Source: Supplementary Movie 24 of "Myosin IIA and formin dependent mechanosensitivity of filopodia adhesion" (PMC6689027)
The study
The authors study filopodia induced by myosin X in cultured cells, and test what myosin II and formins do in filopodia adhesion. One tool is SMIFH2, a small-molecule formin inhibitor. This movie is from a cell-free test of that drug with purified proteins.

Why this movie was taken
Active mDia1 formin (FH1FH2DAD) is anchored by an antibody to the glass of a microfluidic chamber under gentle flow. It first nucleates filaments from Alexa488-labelled rabbit muscle actin, giving short fluorescent segments (bright dashes). From time zero the solution holds 1 µM unlabelled actin and 4 µM profilin, so newly added actin is not visible. This movie should be the one with 100 µM SMIFH2, its partner being the control without drug; this is inferred from the order in the text, not from a label. Single-channel epifluorescence, grey scale. The clock runs from 00:00 to 06:20 (read as min:s), about 20 s between frames. Scale bar 10 µm.

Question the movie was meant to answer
With SMIFH2 present, what happens over time to the labelled filaments held by surface-bound formin?

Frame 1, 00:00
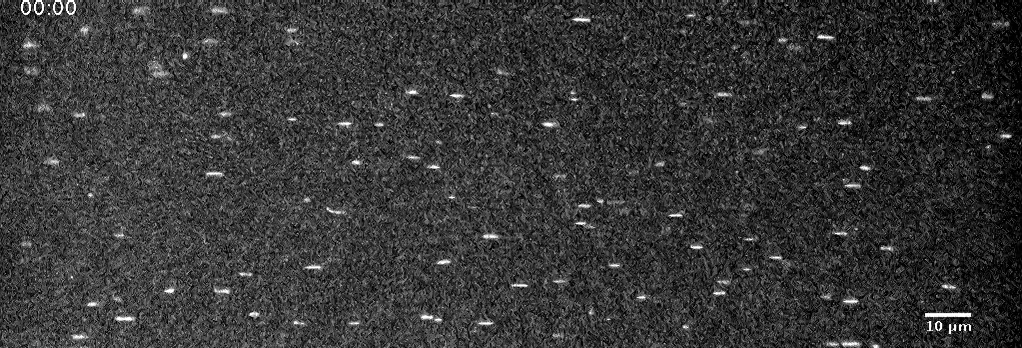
Each tethered filament is a small polymerisation machine. An mDia1 FH2 dimer, held to the glass through its antibody, encircles the barbed end, while the pointed end trails free in the flow. In other work, the flexible FH1 domains capture profilin-actin and deliver it to that barbed end, and the FH2 dimer steps onto each new subunit without letting go. Growth therefore happens at the anchor. From now on the incoming actin is unlabelled, so elongation should push each labelled segment downstream at the end of an invisible new stretch. If the formin loses its grip, the whole filament should wash away. The assay can thus separate two possible effects of SMIFH2, slower elongation and loss of processive attachment, though bleaching or breakage could also make a segment vanish.

At time zero the formins have already nucleated nearly a hundred detectable labelled filaments: the segments, mostly about 2–3 µm long, lie parallel, as expected for filaments combed out by flow. Several are sharp at one end and fainter toward the other, probably because the free end fluctuates away from the focal plane. The dimmest, blurred ones may lie higher or be only loosely held. One frame cannot show whether any filament is growing or whether the drug has acted.

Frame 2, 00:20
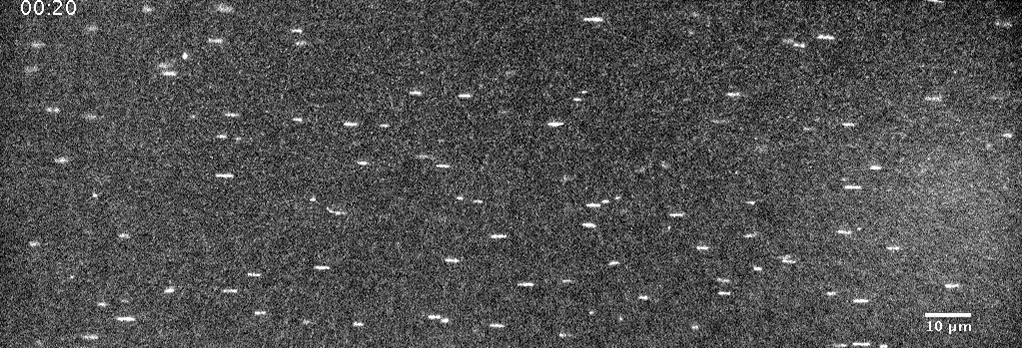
Most anchored mDia1 dimers are elongating their filaments. Many labelled segments have moved about 1–2.5 µm downstream while keeping roughly their original length, as expected if unlabelled actin is being inserted at the formin-held barbed end and pushing the older actin ahead. Several other segments, scattered among the moving ones, have not shifted, which rules out stage drift. Those filaments probably have an inactive formin or are stuck to the glass along their side.

The typical advance, roughly 1.5–2 µm in 20 s, corresponds to about 30 subunits per second. That is within the range reported elsewhere for mDia1 working with profilin-actin, though slipping anchors could mimic some of it. Nearly all the clear segments can still be matched, so there is no widespread loss of grip. If SMIFH2 is present, it has neither stopped elongation nor released most filaments in this first interval; a partial slowing cannot be judged without the control.

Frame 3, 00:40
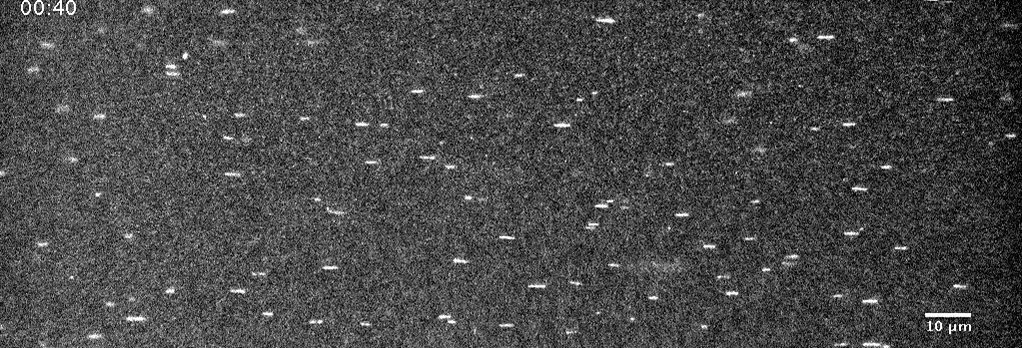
The formin-held barbed ends kept adding unlabelled actin at about the same pace as before. Most labelled segments moved another 1.3–2.7 µm downstream at nearly constant length, typically just under 2 µm, or again roughly 30 subunits per second. Two successive steps of similar size argue for continuous processive growth over anchors giving way now and then. The same minority of segments stayed put, which fits inactive formins or filaments stuck to the glass.

Widespread release is still not visible. Some segments blurred while others that had been faint sharpened, so brightness here probably tracks the height of the free filament more than its loss. One broad, faint streak appeared among the anchored filaments; it could be a freed filament passing in the flow, but I cannot match it to a vanished segment. If SMIFH2 is present, 40 seconds has produced neither obvious slowing nor detachment on a large scale.

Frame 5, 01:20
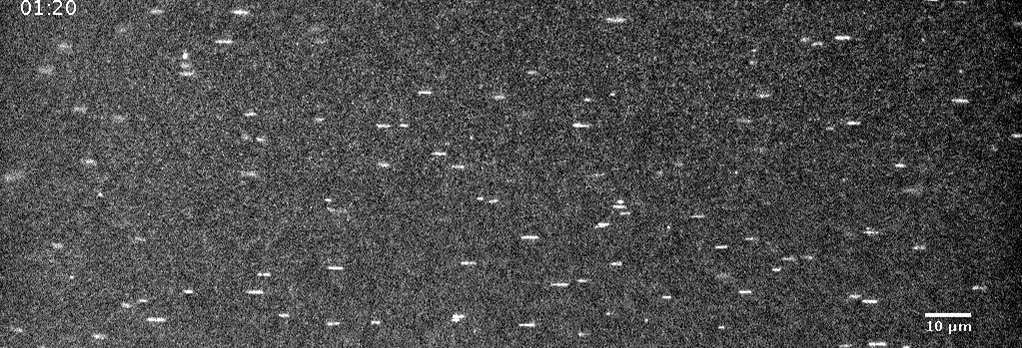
Processive elongation continues, but the anchored mDia1 dimers clearly do not all work alike. The fastest filaments advanced their labelled segments about 4–5 µm in 40 s, roughly 35–45 subunits per second, so the earlier 30 per second is low for this group. Others gained only 1–2 µm, and a few stayed still. Two neighbouring filaments show the contrast: the longer segment drew level with a shorter one that started ahead. Because both sit in the same flow, the difference probably lies in each formin or in drag and sticking at the glass, and need not be a drug effect.

Most filaments remain held. One bright segment that had been advancing steadily is gone, and a blurred streak lies about 9 µm downstream, too far for growth alone. This is probably a formin losing its filament, though anchor failure or breakage would look the same. The earlier faint streak has gone too, which fits a freed filament passing through. So far, release looks sporadic.

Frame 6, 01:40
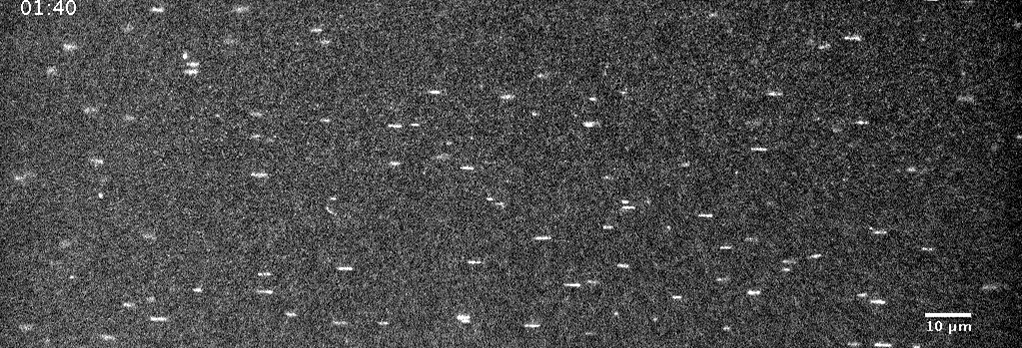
The anchored mDia1 dimers are still feeding actin into most barbed ends, with no sign of slowing. Many labelled segments advanced about 2–2.5 µm in 20 s, and the fastest nearly 2.7 µm, or roughly 37–50 subunits per second. The spread persists: in one close-set pair, one filament gained about 2 µm and its neighbour only about 1 µm, while a few segments elsewhere barely moved.

One more filament probably came loose: a bright, sharp segment near one edge of the flow field disappeared within 20 s, with no match downstream, while others of similar brightness stayed. Not every disappearance is release, however. One member of a tight cluster is missing beside two growing neighbours, but it had been holding its place without advancing and had been faint at 00:40, so it may only have swung out of focus. Farther downstream a segment turned sharp at a spot where a blurred, stationary one had been visible since the start; this filament dropped into focus and is not a freed one caught by the glass. If SMIFH2 is present, release remains a minority outcome and elongation continues.

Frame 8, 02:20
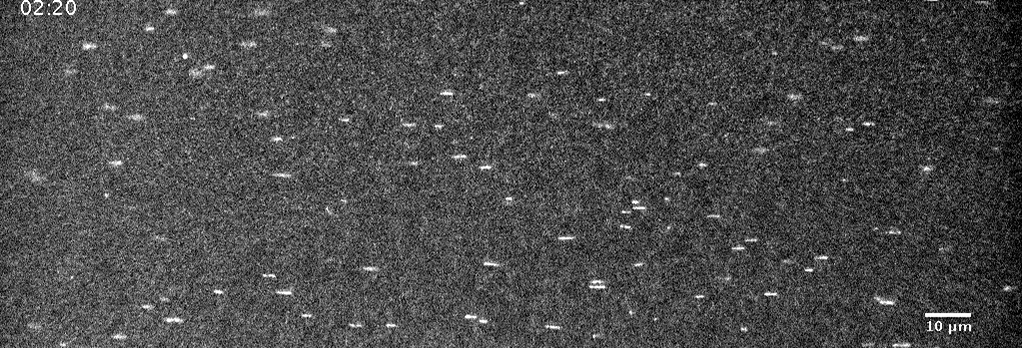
Most mDia1 dimers are still holding their barbed ends and inserting actin at an undiminished pace. Typical labelled segments advanced about 3.5–5 µm in 40 s, and the fastest nearly 6 µm, or roughly 30–55 subunits per second. The fast filaments grew steadily through the interval, with no general pause.

The slower group gained only 1–2 µm. One fast filament carried its labelled segment about 5 µm to draw level with a neighbour that had moved only about 1 µm. The two briefly lay end to end like one long segment, then resolved side by side, so this was overtaking, not annealing.

Nearly all clear segments can be matched, so the sporadic losses suspected earlier have not accelerated. One stationary filament dimmed in place, more likely lifting from focus than released, and a short segment appeared and stayed put, perhaps a stray filament stuck to the glass. If SMIFH2 is present, it has not rapidly broken most formin–barbed-end attachments; slower release or partial slowing relative to the control remains possible.

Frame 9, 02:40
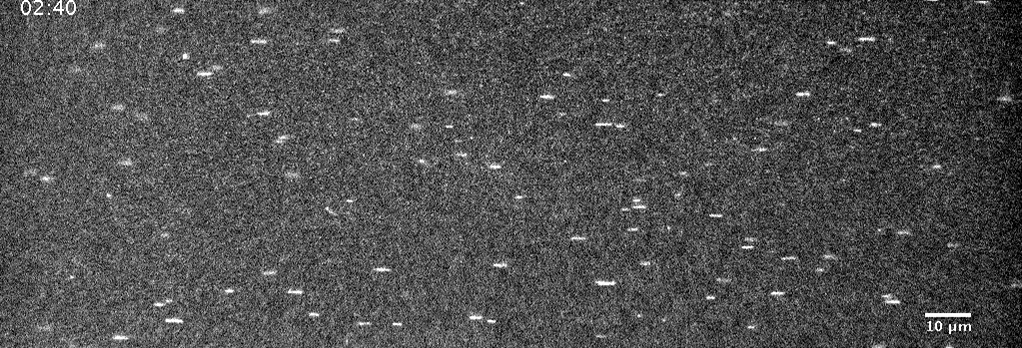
The surface-held mDia1 dimers keep inserting actin without visible slowing. Many labelled segments advanced about 1.8–2.5 µm in 20 s, roughly 33–46 subunits per second, matching the pace before. Within one small group, a filament kept elongating by about 2 µm while its near neighbours barely moved, so the poor movers remain a local property of individual formins or of sticking, not a general arrest.

One bright segment that had been sharp in the previous frame vanished and has no clear match downstream. That is probably another sporadic release, though lifting out of focus is possible. A close side-by-side pair now appears as one longer bright segment; overlap is likelier than joining, but loss of one filament cannot be ruled out. Conversely, a blurred streak resolved into two sharp segments lying end to end, showing that filaments can return to focus and that dimming alone is poor evidence of detachment. If SMIFH2 is present, most attachments still survive at 02:40.

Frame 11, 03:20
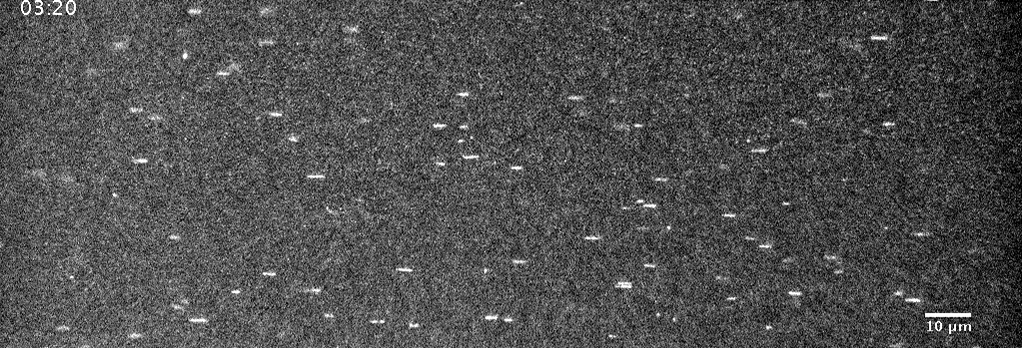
The mDia1 dimers that still hold filaments continue to insert actin at an undiminished rate. Typical labelled segments advanced about 3–5 µm in 40 s, and the fastest about 6 µm, or roughly 28–55 subunits per second. The slow group persists: one filament carried its segment about 4 µm past a neighbour that did not move at all.

The segment that had looked single and unusually long has resolved into two parallel filaments, both about 4 µm farther on. This supports the overlap reading at 02:40 and weakens the idea that one filament was lost; both formins probably kept their grip.

Several short or isolated segments, however, no longer have a clear match. They are weak evidence of release. Two that lay almost end to end in the middle of the field at 03:00 are both undetectable 20 s later, and neighbours fading together is easier to explain by free ends lifting out of focus than by two independent releases. One long-blurred filament also sharpened again after moving nearly 5 µm. If SMIFH2 is present, this interval gives no firm sign of detachment, and the filaments that can be followed elongate normally for this movie.

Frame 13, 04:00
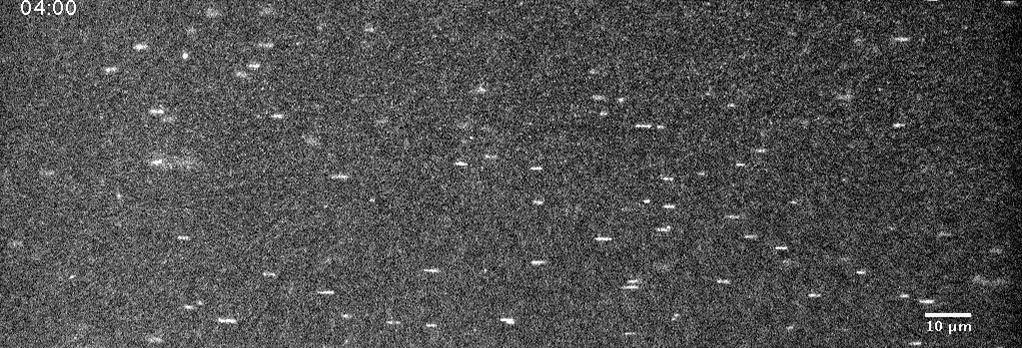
The mDia1 dimers that still hold filaments keep inserting actin with no general slowing: typical labelled segments advanced 3.5–5 µm in 40 s and the fastest about 6 µm, roughly 32–57 subunits per second. The slow and stationary minority remains, and one growing filament has now drawn level with a neighbour that stayed put. The close parallel pair advanced only about 1.5 µm, nearly all in the first 20 s, after about 4 µm in the previous interval. These two filaments were probably held up by local sticking, as others nearby grew normally.

Three bright segments vanished without a match, probably by release: one that had stopped advancing by 03:20, one short one, and one that was sharp at 03:40 near the upstream edge. About 20 µm downstream of that last filament's place, close to its line, a broad faint streak appeared just beyond an anchored segment, so it may be the freed filament passing; a second such streak lies elsewhere. Against this, several blurred segments sharpened after advancing about 4 µm, and two neighbours exchanged sharpness while growing together, so formins were still holding filaments that had looked nearly lost. If SMIFH2 is present, its effect by 04:00 is sporadic detachment, now somewhat more frequent; partial slowing still needs the control.

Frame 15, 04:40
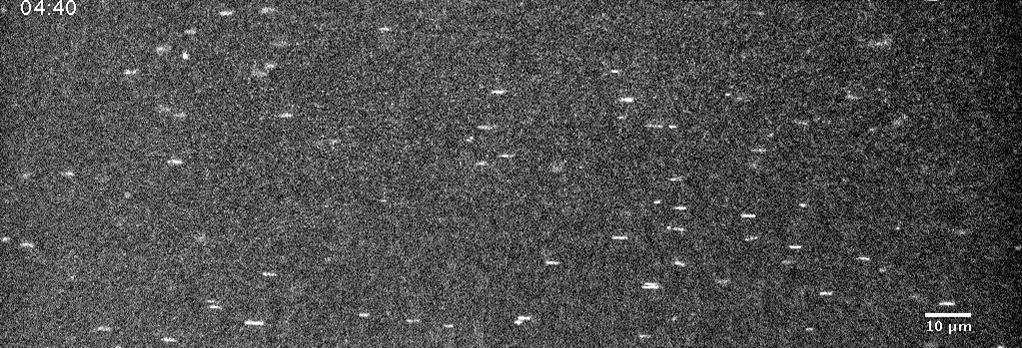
Most surviving mDia1 dimers are still feeding actin into their barbed ends, but loss of filaments is now clearer than before. Typical labelled segments advanced about 2.5–4.5 µm in 40 s and the fastest nearly 6 µm, up to roughly 55 subunits per second, so the growth machinery itself has not failed. The close parallel pair, held up earlier, moved on by about 4 µm, which supports temporary sticking rather than formin arrest.

At least three bright, sharp segments vanished without a match downstream: one within 20 s, and two others after first advancing normally. Neighbours at similar brightness kept growing, so abrupt release of the filament or its anchor is likelier than bleaching, though lifting out of focus remains possible. The two broad streaks seen at 04:00 were gone 20 s later, as expected for freed filaments in transit. If SMIFH2 is present, detachment may be accumulating, but without the control it cannot be assigned to the drug.

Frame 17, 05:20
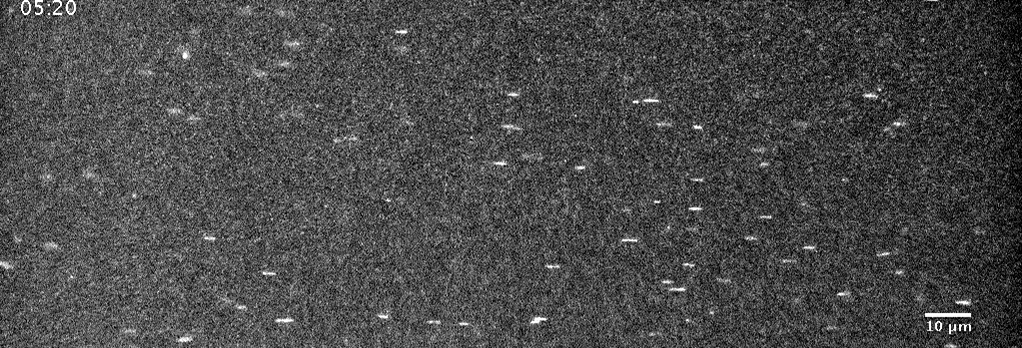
Most mDia1 dimers that still hold filaments continue to add actin at full pace. Typical labelled segments advanced about 3–5.5 µm in 40 s, and the fastest about 6 µm, roughly 28–57 subunits per second. The close parallel pair drew apart as one segment gained nearly 6 µm and the other about 4 µm, so each formin (or its local drag) sets its own pace. The stationary minority persists.

One short segment advanced and then vanished, a likely release; a second dimmed in place of advancing sharply and was lost, which is more ambiguous. Another segment, undetectable at 05:00, reappeared about 5 µm farther on, and several blurred ones sharpened after similar advances. The bright segments that vanished just before 04:40 behave differently: their expected paths have stayed empty for 40 s or more, so release remains the likelier reading for them. Filaments growing at these rates should by now carry invisible stretches of some 30–40 µm, probably letting their labelled free ends wander from focus more. If SMIFH2 is present, detachment stays filament by filament, with fewer clear losses in this interval than in the one before.

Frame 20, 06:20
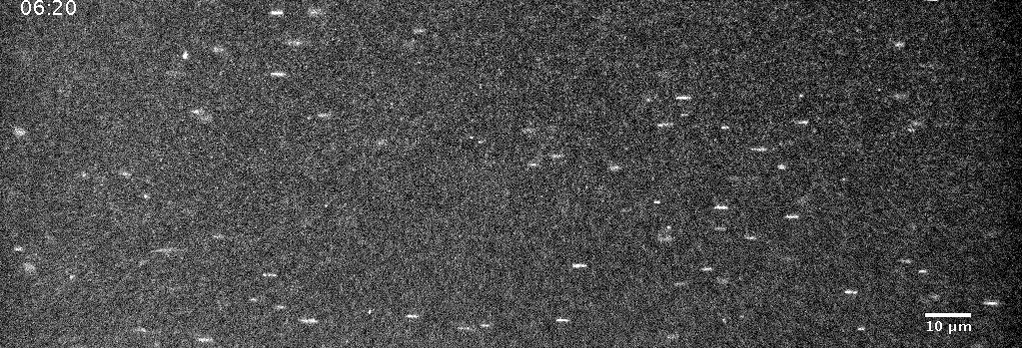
At the end of the recording, most mDia1 dimers that still hold filaments keep feeding actin into the barbed ends. Typical labelled segments advanced about 5–7.5 µm in 60 s, roughly 30–47 subunits per second and similar to earlier, while a few stayed put.

Some filaments were probably released. Three segments, two of them bright, vanished within the first 20 s, and another bright one was lost after 05:40, all without clear matches. One of two overlapping filaments also seems to have gone while its partner kept growing, because their joint signal fell by about half. The most direct sign comes last: a segment that had advanced steadily to 06:00 is gone at 06:20, and a thin streak about 7 µm long lies some 20 µm downstream on the same line, as expected for a freed filament drifting away. A faint oblique streak at 06:00 was different. It lay where a close pair had been and resolved back into two segments slightly farther on, so those filaments were swinging out of focus and were still held. Another segment blurred completely, then sharpened about 7 µm beyond its 05:20 position, so blur alone still does not mean release.

Over the whole movie, sustained elongation is clear and detachment looks gradual. This argues against a rapid block of mDia1, but would also fit the drug-free control. Whether SMIFH2 was present, or shortened attachment, requires confirmed labelling and survival counts from both movies.

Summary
Each surface-held mDia1 dimer encircles a barbed end, and FH1-bound profilin-actin is known from other work to feed it. New unlabelled subunits therefore enter at the anchor and push the labelled segment downstream. From 00:00 to 06:20 most traceable segments moved this way without lengthening (about 2.4 µm throughout), the farthest by about 40 µm, so some formins held on through roughly 15,000 additions.

The pace was nearly constant. The median was about 30 subunits per second up to 01:20, 33 up to 04:00 and 33–36 later. A minority stayed still or stopped.

Segments also vanished one by one. Detectable segments fell from about 95 to 67, with little change up to 01:20. Of 42 isolated filaments followed individually, 9 were lost by 04:40 and 13 by 06:20. Most bright losses that never returned (9 of 12) came after 03:20. Detachment probably explains many; breakage, bleaching and defocus remain possible.

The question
Partly. If SMIFH2 was present, formin-held filaments kept elongating quickly while fewer and fewer remained. Paths left empty after 04:00–04:40, beside surviving neighbours, and a freed-looking streak at 06:20 support real release.

The partner movie, presumably the drug-free control, also loses filaments: 7 of 49 isolated ones by 04:40, when it ends. The difference from 9 of 42 is within chance, and detectable segments fell by a fifth here and about a quarter there. Median growth there was about 33–37 subunits per second, so any slowing here is at most about 10%. These two movies alone therefore show gradual loss, but not that the drug caused it. The late rise in loss falls mostly where the partner offers little or no comparison. Later work by authors of the original study says that SMIFH2 efficiently detaches filaments from glass-anchored mDia1 (PMC8121067); that rests on more than these frames.

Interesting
First, growth at 100 µM SMIFH2 would be surprising. A review gives half-inhibition of formin-mediated elongation near 4 µM and of barbed-end affinity near 30 µM (PMC10218792). Here filaments that stay bound grow almost as in the partner. Perhaps only formins without the drug are seen growing, or the drug acts mainly by release. Labelled formin and a dose series would test this.

Second, loss appears to rise late. Drug action may build up, but longer filaments also feel more drag, and tension alone speeds mDia1 dissociation strongly while raising elongation only moderately (PMC5969902). The small speed-up in this movie, seen in 70% of 46 filaments followed to 02:40, would fit that drag or incomplete solution exchange. My confidence in the cause is low; varying flow would separate them.

Third, some filaments stopped without leaving. One in the lower part of the field advanced slowly until about 02:40, then held its place to 06:20; the parallel pair near 04:00 paused and resumed. This could be sticking or formin stalling. Sparsely labelling incoming actin would show whether stuck filaments keep growing and buckle.

